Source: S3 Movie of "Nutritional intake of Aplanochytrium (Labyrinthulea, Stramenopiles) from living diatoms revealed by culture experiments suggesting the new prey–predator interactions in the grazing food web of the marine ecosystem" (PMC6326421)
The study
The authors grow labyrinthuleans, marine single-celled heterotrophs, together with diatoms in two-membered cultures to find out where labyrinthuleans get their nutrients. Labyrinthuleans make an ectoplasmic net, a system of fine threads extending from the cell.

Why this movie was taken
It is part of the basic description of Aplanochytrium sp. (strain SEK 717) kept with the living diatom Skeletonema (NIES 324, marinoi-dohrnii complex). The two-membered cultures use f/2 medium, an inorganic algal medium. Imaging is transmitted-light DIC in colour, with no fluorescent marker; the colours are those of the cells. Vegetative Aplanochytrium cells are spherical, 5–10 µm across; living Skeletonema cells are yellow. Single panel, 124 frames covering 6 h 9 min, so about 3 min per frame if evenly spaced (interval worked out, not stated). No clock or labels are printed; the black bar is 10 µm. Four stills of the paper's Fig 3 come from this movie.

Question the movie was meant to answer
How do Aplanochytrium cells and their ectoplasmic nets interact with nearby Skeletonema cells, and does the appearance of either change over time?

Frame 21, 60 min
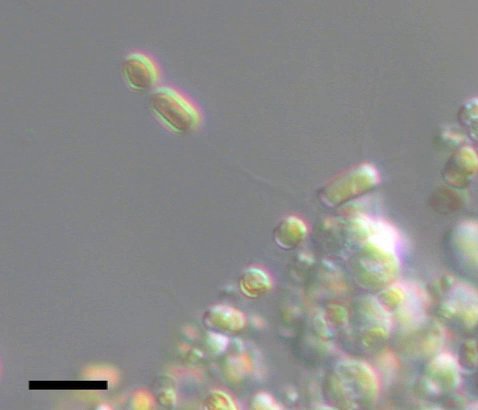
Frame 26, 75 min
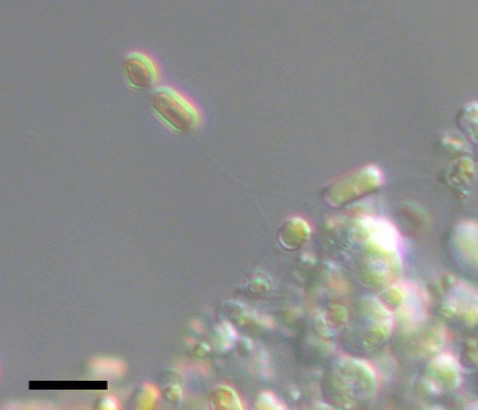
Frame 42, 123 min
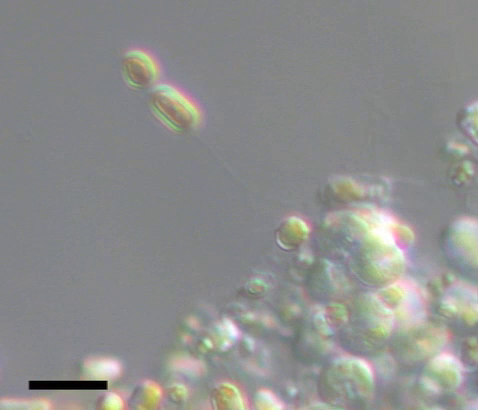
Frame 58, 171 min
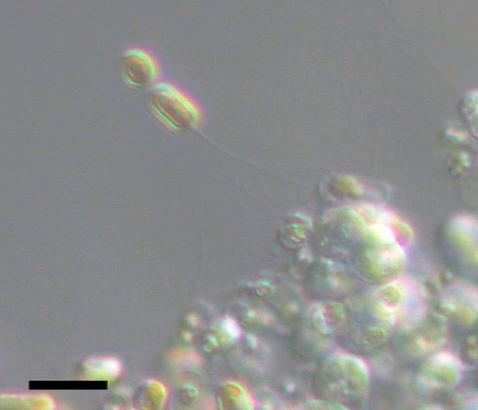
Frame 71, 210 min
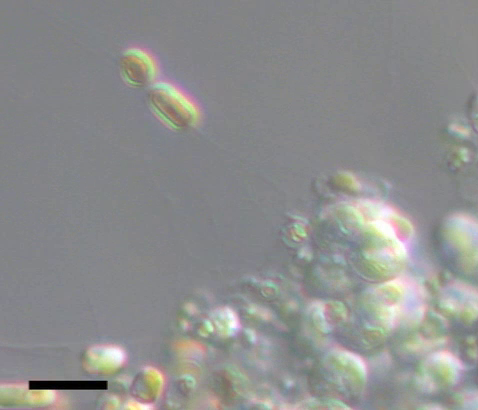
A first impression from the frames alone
Long survival with probable net contact, then all-or-none rupture. The rod, edge sphere and inner sister look smooth and pigmented for roughly 50 min, 2 h and 5 h after strands are first seen near them, then collapse in one or two 3-minute steps. The two linked sisters fail about 150 min apart. Such variable delays with abrupt endings suggest a threshold such as frustule-seam opening, turgor failure or membrane permeabilisation, or a separate late trigger, rather than gradual external digestion. Contact itself is not proven.

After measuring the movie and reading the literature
Net-fed diatoms look intact, then suddenly collapse
Diatoms lying among the feeding threads of a marine protist keep their yellow, full look and then collapse within one or two three-minute frames, which the source paper already reports as sudden shrinkage 2–5 hours after thread attachment.

The tests that would settle the cause are missing: no diatom-only film, no viability dye, and contact was not scored cell by cell. What follows establishes how the cells die in appearance, not why.

Skeletonema cells beside Aplanochytrium nets keep their yellow, full look and then collapse abruptly. This held for 5 of 5 cells tracked: the edge sphere lost 84% of its yellow signal between frames 56 and 57, the outer sister 80% (72-73), the inner sister 83% (123-124), a second sphere most of its signal over 22-24, and the rod was emptied over 39-40 (by eye). Neighbours did not change in those frames. The two linked sisters failed about 153 min apart.

S1 is the same field in wide view. Of 83 automatic loss events there, 40 took one interval and 49 at most two; most of the 40 are real collapses, about a third are blurred. The other 34 took longer. Viewed one by one, they include cells that only moved, cells that were abrupt by eye, and many unreadable ones; no clear in-focus gradual death was seen, but some cannot be excluded. In S2, two of two cells lost about half their signal within one minute.

Some measurements go against 'all-or-none'. The inner sister dims by about 20%, the rod by about 8%, and the S2 upper cell by about 37% before the step; rotation or defocus may be responsible. The inner sister's strand thickens about two-fold in the last 15-30 min, but the outer sister's does not clearly do so. A strand lies beside the outer sister from frames 3-4, so waits counted within the movie are lower bounds.

The source paper already reports this: 2–5 h after attachment the chloroplast 'suddenly (1–3 min)' shrinks. Fig 3 shows it for the inner sister with the net enlarging first, Fig 1 for the field, and S2 Fig for a Chaetoceros cell within one minute. SEM shows a net tip inside a diatom. Filter-separated diatoms were not killed, though that used A. kerguelense rather than the filmed strain. Cultures are stated to be axenic.

The interpretation is partly supported: loss of cell integrity after net contact is the best reading (about 75%, inference). Frustule seam, turgor or membrane, and trigger or accumulated damage, cannot be separated in DIC. A vampyrellid that breaches an algal wall before a sudden burst is an analogy only. What remains unreported is one pair of sisters dying at different times and rough event counts.

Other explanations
(1) Spontaneous or stress death that simply looks abrupt: about 12%. For: dead Skeletonema are also counted in single culture and no film shows how they die. Against: living cells increase in single culture but not in mixed culture, and the S1 field is nearly cleared in 14 h. Those counts and the filter test used A. kerguelense, not the filmed SEK 717.
(2) Gradual external digestion as the direct cause of the visible change: about 8%. For: slow signal declines before collapse in 3 cells (inner sister, rod, S2 upper cell) and 34 of 83 slower S1 events, mostly unreadable or moving. Against: single-interval collapse and the filter test. Slow hidden damage ending at a threshold is compatible with everything seen.
(3) Bacterial lysis: about 3%; the paper states strains were axenic, not checked in the movie.
(4) Focus, motion, splicing or compression: about 2% for S3 collapses, since neighbours are unchanged.
(5) Late trigger versus accumulated damage: undecided. Strand thickening before collapse was clear in 1 of 2 sisters tested.

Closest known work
Nearest: PMC6326421 (source, opened): the same finding, 2-5 h wait, 1-3 min collapse, net penetration and net enlargement before collapse. Left over: event counts and one pair of sisters failing 153 min apart.
PMC13685785 (opened, passages): aplanochytrids on more algae; aggregates, then content contraction or fading; algae the nets do not adhere to are not targeted; no minute-scale timing in the passages read.
PMC13524835 (opened, passages): Pirsonia on Coscinodiscus; single-cell survival curves from chlorophyll loss, most hosts dead within 48 h; a different parasite.
PMC11358034 (opened, passages): vampyrellid Strigomyxa; local wall breach then sudden eruption of algal cytoplasm, probably turgor-driven; an analogy only.
PMC13710752 (abstract opening seen in search, not opened): Alteromonas breaches the frustule and protoplasts emerge.

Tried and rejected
Image registration of S3 onto S1 returned no output; matched by event frames and views instead. A first S1 tracking list mixed moved and merged cells with deaths; the stricter version still contains moved cells among its slow events, so 40 of 83 is a rough fraction, not a rate. In S2 the lower-right cell's later decline reflects drift out of the fixed box. Strand thickening before the outer sister's death: weak, not claimed. Survival analysis from first contact: not possible, strands are faint and the outer sister's strand is present from the start. Three further literature searches gave no closer case.

